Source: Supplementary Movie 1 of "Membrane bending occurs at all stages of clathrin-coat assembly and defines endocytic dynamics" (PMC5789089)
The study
The authors use polarized TIRF microscopy, which lights only a thin layer next to the coverslip, to follow membrane shape during clathrin-mediated endocytosis in living human SK-MEL-2 cells.

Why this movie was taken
It shows a representative cell from the pooled live-cell data. The cell is gene-edited so that its own clathrin light chain carries mTurquoise2 (Tq2) and its own dynamin2 carries eGFP; the membrane is labelled with the dye DiI. Left panel: clathrin-Tq2. Middle: dynamin-GFP. Right: P/S, the ratio of DiI images taken with two light polarizations; it is higher where membrane is tilted away from the coverslip, at any such feature and not only at endocytic sites. The authors overlay tracks on single sites, coloured green, red or blue for three classes based on the timing of the clathrin and P/S signals. A red outline follows the cell edge; the text does not explain it. One frame about every 2.25 s (0.44 Hz), about 7.5 min in all; playback 15 fps. No scale bar is visible.

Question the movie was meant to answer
At single sites, how is the P/S signal timed relative to clathrin and dynamin, and is this timing the same across one cell?

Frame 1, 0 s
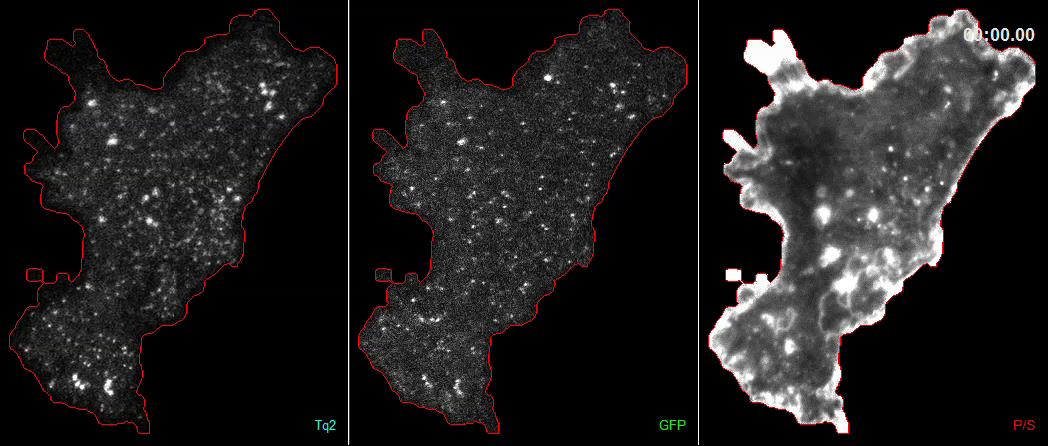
This is the adherent underside of a human SK-MEL-2 melanoma cell, where clathrin-mediated endocytosis carries membrane and receptors inward. Adaptor proteins recruit clathrin from the cytosol, and it assembles into a lattice on the inner membrane face. The membrane under the lattice bends into a pit, and dynamin2, a GTPase, collects at the narrowing neck and cuts the vesicle free. Other work leaves open whether the coat curves as it grows or first assembles flat and bends later. P/S, which reports tilted membrane, can show when bending begins relative to clathrin arrival; because both proteins are tagged at their own genes, their levels should be near normal.

Endocytosis appears to be under way across the whole underside: clathrin forms many puncta of unequal brightness, and dynamin2 marks scattered puncta too. Brighter clusters carrying both proteins, near the lower end and in the upper lobe, may be larger coats or several neighbouring sites. The membrane is tilted most along the cell margin and protrusions, and in broad patches without obvious clathrin counterparts, probably ruffles or folds. Small, isolated P/S spots in the flatter interior are better candidates for pits, but each needs matching clathrin. A single frame cannot order these events.

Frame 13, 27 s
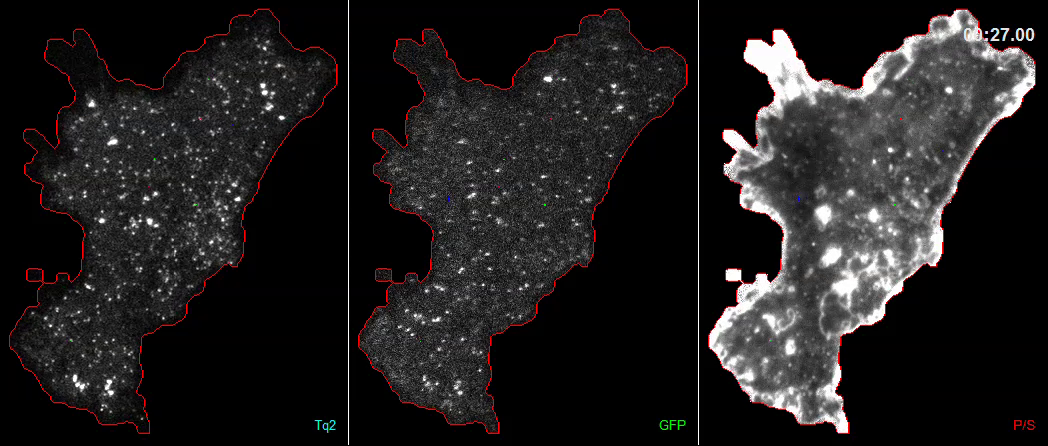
Single endocytic sites are turning over while the cell's larger architecture holds still. In the upper lobe, a close pair of tilted-membrane spots pivots, comes apart and shifts away within about 16 s. Movement of this kind does not suit a pit anchored by its coat, so a mobile fold or an organelle near the membrane is more likely. The neighbouring spot, which stays bright through 27 s, does carry clathrin and dynamin2, so it could be a curved coat that lasts. The crisper clathrin spots after the first frame are probably an image-quality effect rather than a burst of assembly.

The bright clathrin and dynamin2 clusters near the lower end persist, as expected if they are long-lived coats or hotspots of repeated endocytosis. The large interior P/S patches also persist, which makes fast-moving ruffles less likely there and stable folds or raised membrane more likely. Streaks of tilted membrane shift at the base of the upper-left protrusion, probably marginal remodelling. Tracks of all three timing classes have begun in this one cell, but their clathrin–bending order cannot yet be read.

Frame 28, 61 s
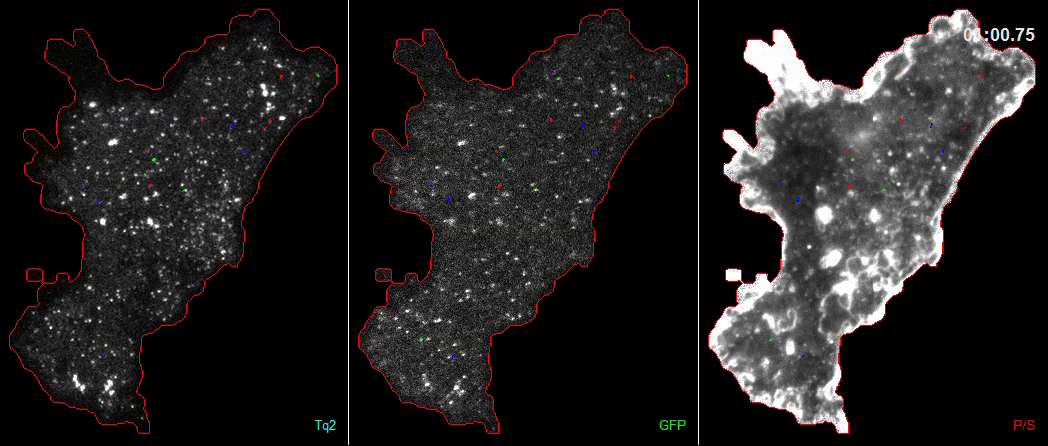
Endocytic sites keep turning over asynchronously, while one bright tilted spot looks less and less endocytic. Near the narrow waist, an isolated membrane spot that was faint at 20–27 s gains strong tilt within about 10 s and is still tilted at 61 s. Neither clathrin nor dynamin2 rises above its surroundings there, so it is probably not a coated pit; a small fold or a DiI-labelled organelle close to the membrane fits better.

In the upper lobe, a bright dynamin2 punctum starts to dim by about 38 s and has lost most of its signal by 61 s, while the weak clathrin beside it hardly changes. Dynamin2 probably dispersed after scission or an aborted attempt, leaving the coat largely in place. Nearby, the membrane gradually gains a broad, hazy patch of tilt, far larger than a pit, so the underside may be lifting gently there.

Tracked sites of different timing classes now lie close together in the interior, which argues against a simple regional division of the cell, although each site's clathrin–bending order still cannot be read.

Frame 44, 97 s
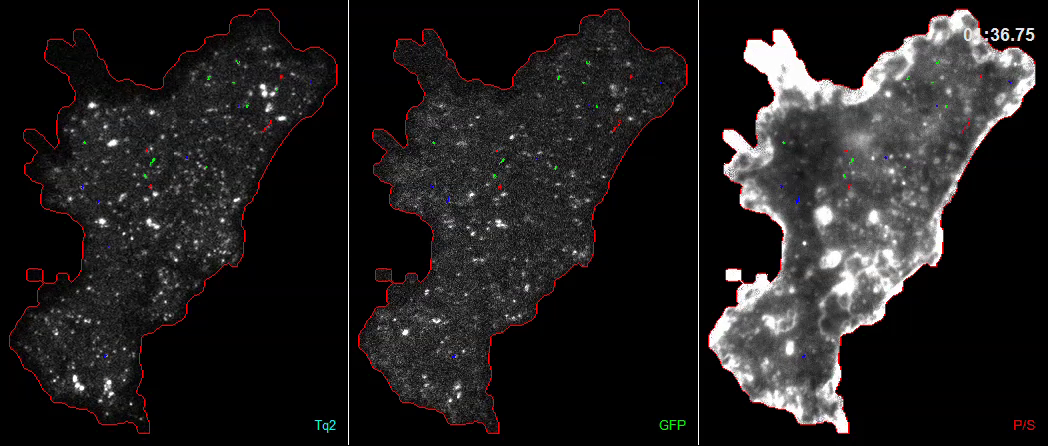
Endocytic sites are being replaced one by one, with very different lifetimes. In the interior of the upper half of the cell, a pair of small tilted-membrane spots present at 61 s is gone or much weaker by 86 s. Beside it a new spot gains strong tilt around 79 s and keeps it through 97 s. The pace would suit a pit bending, but little clathrin and no dynamin2 show at that spot, so it may not be endocytic.

Tracks of all three timing classes end while neighbouring tracks of all three continue, and several new ones, mostly of class 1, start in the upper lobe. If a track's end means its coat left, sites within one class also differ in lifetime.

The isolated waist spot keeps its tilt but has crept by a little more than its own width since 61 s, still without clathrin or dynamin2. A structure sliding along or just above the membrane explains this better than a pit or a fixed dimple. The broad hazy patch has stopped intensifying, so any local lifting is not progressing. The large clathrin clusters persist.

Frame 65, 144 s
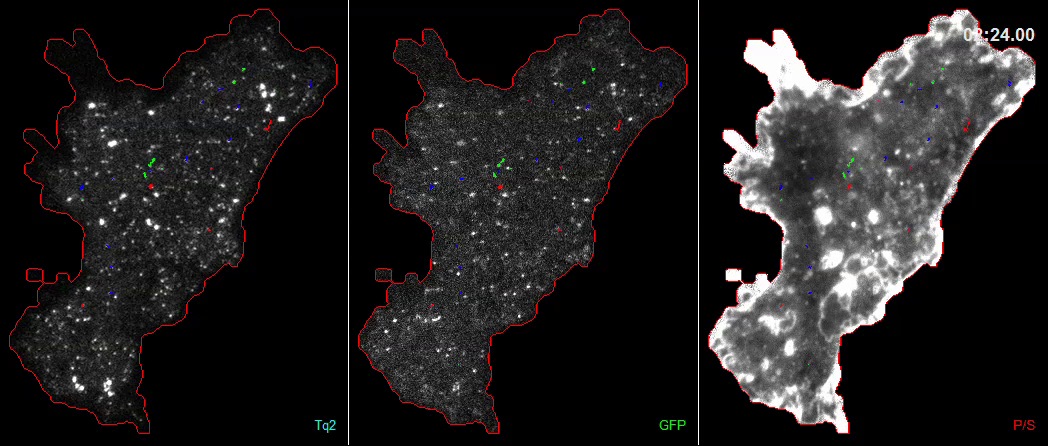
Two tracked sites now show dynamin2 arriving late on clathrin that was already there. At a class 2 site beside the hazy patch, clathrin has been present since about 63 s, tilt is faint from about 99 s, and dynamin2 flares near 117 s and is gone by about 133–144 s. In the upper lobe, a class 1 site gains clathrin and tilt together around 107–121 s, dynamin2 strengthens from about 130 s, and clathrin dims by about 142 s. Both suit a coat bending and then being cut, with bending late at the first and concurrent with coat growth at the second, though single-site signals are weak.

The isolated waist spot keeps gliding, about three widths in all, then abruptly shows up at the nearby margin at 137 s and is gone by 140 s. It never gained clathrin or dynamin2, so a mobile fold or organelle fits, not scission.

At the lower-end clusters, dynamin2 weakens, most clearly in one of them, while clathrin stays bright. Dynamin2 probably exchanges or leaves after individual scissions, with some bleaching, while the coats remain. The hazy patch softens only slightly. Tracks of each class end at different times and new ones start, including two at the waist.

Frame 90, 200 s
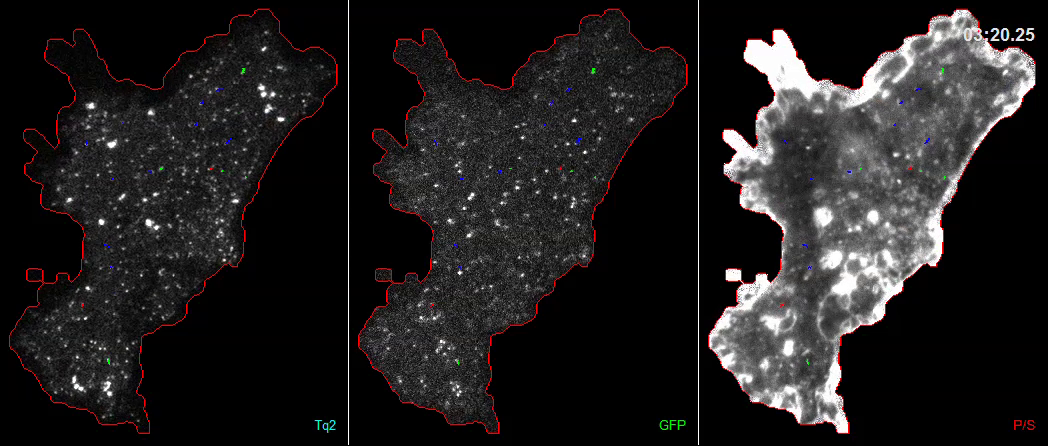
Endocytic sites continue to form and finish independently, and two tracked sites give a readable sequence. Just below the waist, a class 3 site gains clathrin from about 130 s, peaks near 157 s, recruits dynamin2 at about 166–184 s and loses both by about 193 s; tilt is only faint there. Dynamin2 arriving last and leaving with the coat fits scission. Just inside the upper margin, a class 2 site carries clathrin from about 130 s but becomes weakly tilted only around 162–180 s, and both fall by about 190 s. Here bending seems to follow coat assembly, though the tilt is close to the noise.

Between the large raised-membrane patches near mid-cell, two small tilted spots stay bright from about 155 s through 200 s, shifting slightly. One lies over a bright, long-lived clathrin cluster that also holds dynamin2, so it may be a curved coat or several coats rather than one pit completing its cycle.

In the lower lobe, a row of dynamin2 puncta thins while dynamin2 partly recovers at the long-lived clathrin clusters. Renewed recruitment there would suit repeated endocytosis at a hotspot. The hazy patch is still present. Mid-cell and edge tracks end at staggered times while all three classes persist.

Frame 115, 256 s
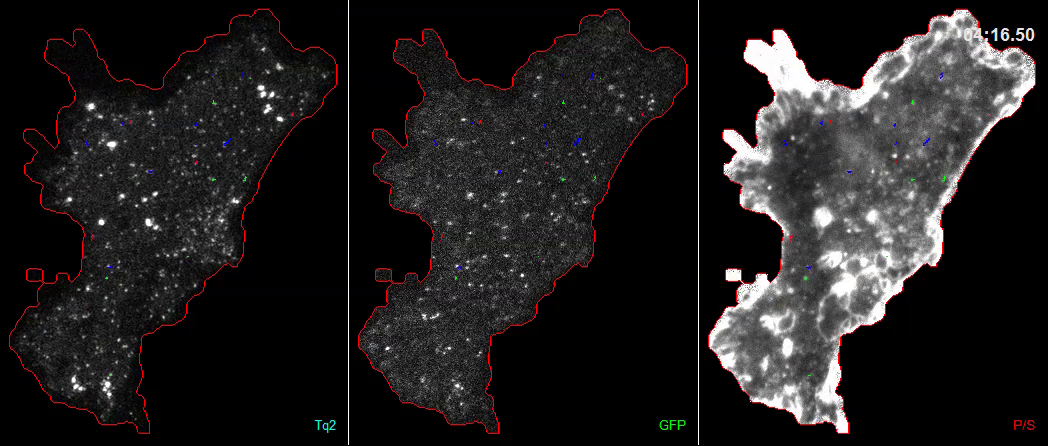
Tilted membrane is not always a pit, and this interval separates moving spots from coated ones. In the flat region near the left-hand margin, a small spot drifts in from about 214 s, becomes strongly tilted by 223 s, dips around 230–234 s, is strong again at 238–252 s and has shifted by 256 s. It moves past a tracked site and has no lasting clathrin or dynamin2 of its own, so a mobile fold or organelle is likelier than a pit. By contrast, a spot in the upper interior stays tilted and in place directly over clathrin, with little dynamin2: probably a curved coat that is not being cut.

The close pair just below the large raised patches is still clear at 247 s, and one member remains on a bright clathrin and dynamin2 cluster, which again suits a lasting hotspot.

At the waist, a class 1 track begins around 202 s over a small spot that was tilted well before. Clathrin remains faint there, while dynamin2 begins to gather near 245 s. Tilt therefore precedes a detectable coat at this place, unless it belongs to a neighbouring structure. A long upper-lobe track ends by 247 s. In the lower lobe, a short row of dynamin2 puncta persists and the large clathrin cluster remains.

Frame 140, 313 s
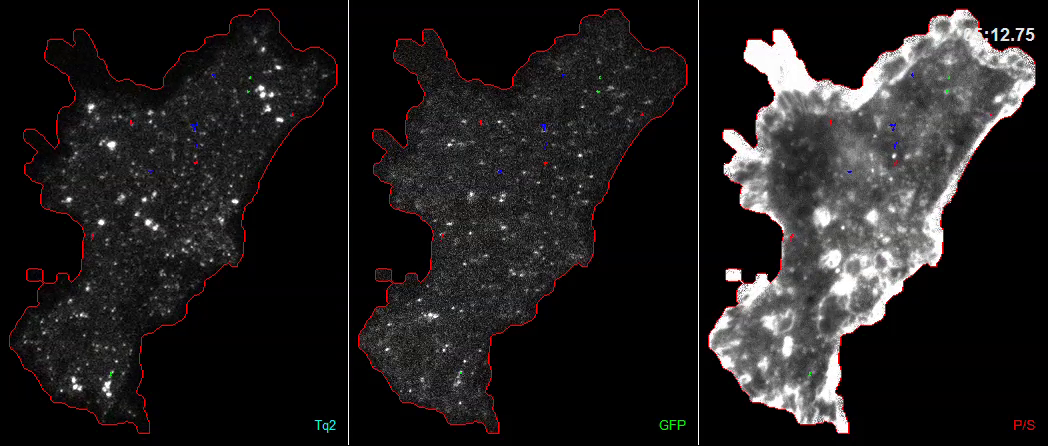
At the waist, an endocytic site seems to complete its cycle with all three signals. On the class 1 track that began around 202 s, clathrin becomes clear by about 267 s, dynamin2 climbs from about 245 s to a maximum near 267–290 s, and the track ends by 304 s. Clathrin is gone and dynamin2 fading by about 301 s, and the tilted spot weakens over the same seconds, leaving only faint tilt at 313 s. Dynamin2 building up and then leaving with the coat fits scission and vesicle departure, though the remaining faint tilt means part of it belonged to something else.

Other structures keep different schedules. The spot near the left-hand margin stays tilted until about 274 s, glides along the margin and fades by 292 s; its motion and lack of clathrin make it a poor pit candidate. A spot in the hazy patch is strong only at 266 s, too brief to assign to a pit. The mid-interior spot beside persistent tracks stays tilted over its own clathrin, without much dynamin2, as a stalled curved coat would.

In the upper lobe, a new track starts around 281 s over membrane that was already tilted, so initiation or coat renewal continues as older sites finish.

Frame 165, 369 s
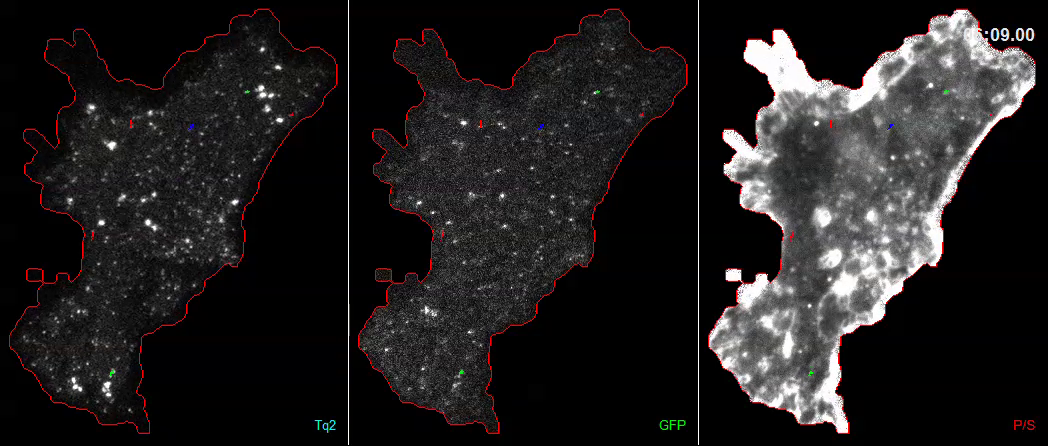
A bright tilted spot moves into the flat upper-left interior and reaches an existing endocytic cluster. It first shows weakly at about 353 s, then travels several of its own widths toward the margin, brightening on the way, and by 369 s lies beside puncta of clathrin and dynamin2 that were already there. Since the spot arrives rather than forming in place, a mobile organelle or fold coming close to the membrane explains it better than a pit bending at that site; the dynamin2 beside it is probably not responding to it, although the cluster's dynamin2 is strong.

Other tilt is also mobile or stalled. In the upper lobe, a bright spot appears by about 317 s, fades from that place after 340 s and is seen further inward by 371 s, so it is either a moving structure or successive sites. The mid-interior spot stays tilted after the tracks next to it end and keeps weak clathrin with almost no dynamin2, so those tracks belonged to other sites and this coat is probably stalled.

All three classes remain, but tracks grow fewer. Clathrin and dynamin2 puncta stay abundant, and dynamin2 re-brightens in the lower lobe, so endocytosis has probably not stopped; late sites may go untracked because the movie ends before they finish.

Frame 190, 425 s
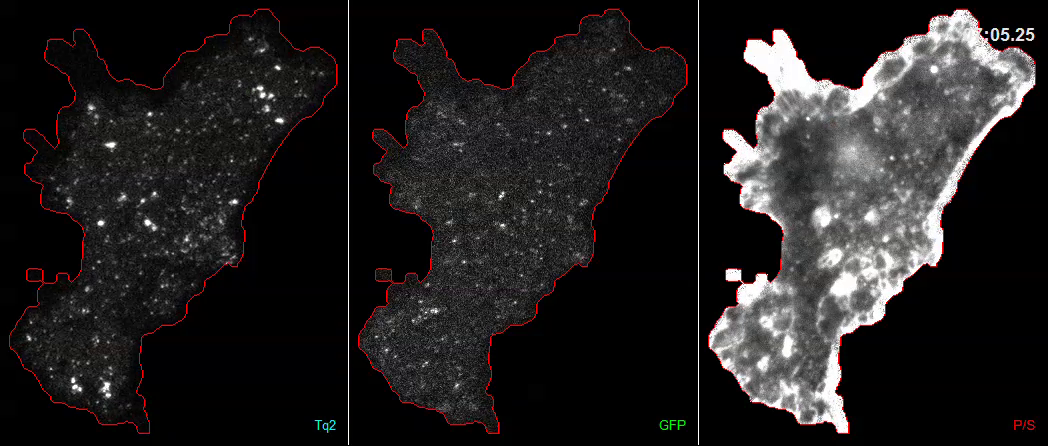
The tilted spot in the upper-left interior does not finish; it keeps gliding slowly toward the margin and is still bright, though smaller, at 425 s. It slides along the clathrin and dynamin2 cluster it met earlier. Dynamin2 there stays strong to about 380–387 s and then falls by more than half, and clathrin weakens later. Dynamin2 loss with the tilt persisting is not what scission of that spot would give, so dynamin2 probably turned over on the neighbouring coats while the moving spot is a separate fold or organelle. Dynamin2 remains bright at mid-cell.

The bright upper-lobe spot also glides steadily toward the margin until about 407 s, then slows. It has no clathrin or dynamin2 above background and is probably not a pit. The hazy patch strengthens again, as expected if the underside lifts and settles reversibly; tilt signal rises slightly across the whole interior too, so only part of the gain is local.

Tracks of all three classes end one by one, and none remains at 425 s. Clathrin puncta and the large clusters persist, so this probably reflects the tracking of complete events, not a halt in endocytosis.

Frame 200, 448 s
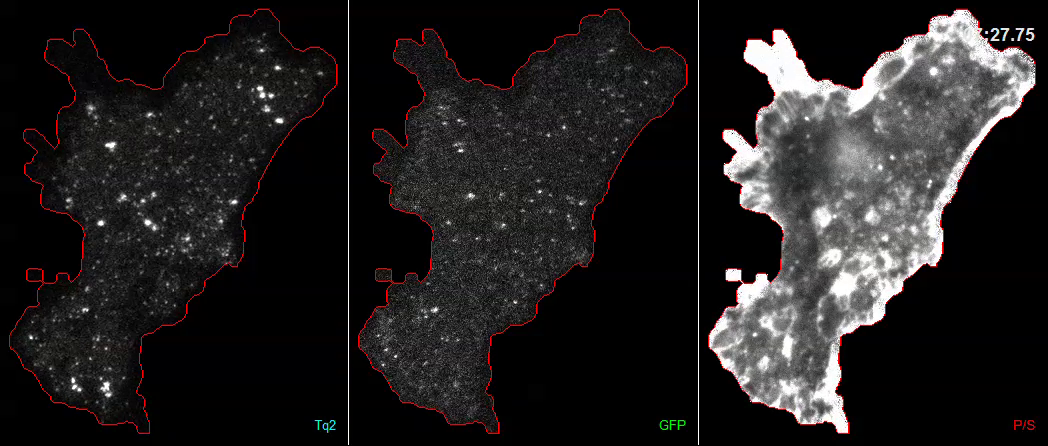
Membrane tilt keeps appearing as the recording ends, but the newest spots show no sign of being coated pits. Just below the hazy patch, a small spot gains tilt between about 430 and 436 s and holds it to 448 s. Near the right-hand margin, one spot at 439 s becomes a close pair by 441 s and persists. Neither place has clathrin or dynamin2 above its surroundings, so folds or organelles near the membrane are likelier than pits. Whether new coats start bending now cannot be told, since no tracks remain to mark them.

At mid-cell, dynamin2 dims at one punctum and stays bright or strengthens at its neighbour, while clathrin remains at both places. Dynamin2 probably comes and goes on persistent coats, without a visible departure of either coat.

The upper-lobe spot has now stopped and stays bright, the upper-left spot is still tilted, and the hazy patch remains, so none of them behaves like a pit. Across the movie, the three timing classes coexist in one cell, arguing against a single uniform schedule. Dynamin2 typically strengthens late in class 2 and class 3 tracks and falls when they end, but the order of clathrin and bending is readable only at a few sites.

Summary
Clathrin assembles on the inner face of the plasma membrane, the membrane bends into a pit, and dynamin2 cuts the neck. In this melanoma cell, sites started and finished independently while the cell outline held nearly still. The clearest complete events lie under the tracks. Below the waist, a class 3 site gained clathrin from about 130 s, then dynamin2 at 166–184 s, and lost both by 193 s. At a class 1 waist site, clathrin and dynamin2 peaked at about 267–290 s and clathrin was gone by about 301 s as the tilt weakened. Scission is the likely ending.

The brightest isolated tilt spots were mostly not pits. A waist spot (20–137 s), a left-margin spot (214–292 s), an upper-left spot (353–448 s) and an upper-lobe spot moved across the membrane, with no clathrin or dynamin2 travelling with them.

Large clathrin clusters in the lower end and upper lobe lasted from 0 to 448 s while dynamin2 there fluctuated and declined. Tracks are absent at 0 s and after about 425 s although puncta remain, probably because only complete events were tracked.

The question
The movie answers this partly. Tracks of all three timing classes coexist at 97, 200 and 369 s, sometimes close together, so by the authors' classification timing is not the same across one cell. Averaged over the class 2 and class 3 tracks, clathrin rises near the start, dynamin2 is strongest late in the track, and both fall after the end. Tilt also tends to grow during class 2 tracks, after clathrin, whereas at class 1 sites it is present from the start or before. The dynamin2 timing is firm; the tilt differences are near the noise because single pits add little P/S over a changing background. One class 2 site shows clathrin from 130 s and tilt only at 162–180 s; one class 1 site in the upper lobe gains both around 107–121 s. In fixed SK-MEL-2 cells, about half the coat is assembled before bending begins [PMC9929656]. Calibrated intensity traces at many sites are needed.

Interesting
First, the large clathrin clusters persist for the whole movie while dynamin2 at the lower end weakens to about 170 s, partly recovers, then declines again, some of it probably bleaching. They could be hotspots releasing vesicles repeatedly, or plaques on which dynamin2 exchanges without scission. I am confident of the persistence, not of the cause. Super-resolution or correlative electron microscopy, with a pH-pulse scission assay, could separate these.

Second, a broad hazy patch of tilt in the upper interior peaks at about 70–90 s, weakens slowly to about 250 s and strengthens again by about 405 s. The underside may lift and settle reversibly. P/S also rises by about a third across the interior during the movie, so dye or illumination contributes, but the patch changes beyond that. My confidence is moderate. Interference reflection microscopy with an adhesion marker would test it.

Third, bright tilted spots glide over the underside without carrying clathrin or dynamin2. They could be membrane folds, or DiI-labelled organelles near the membrane. My confidence that most are not pits is fairly high; in their identity, low. Imaging actin and endosome markers, then inhibiting actin, would help.

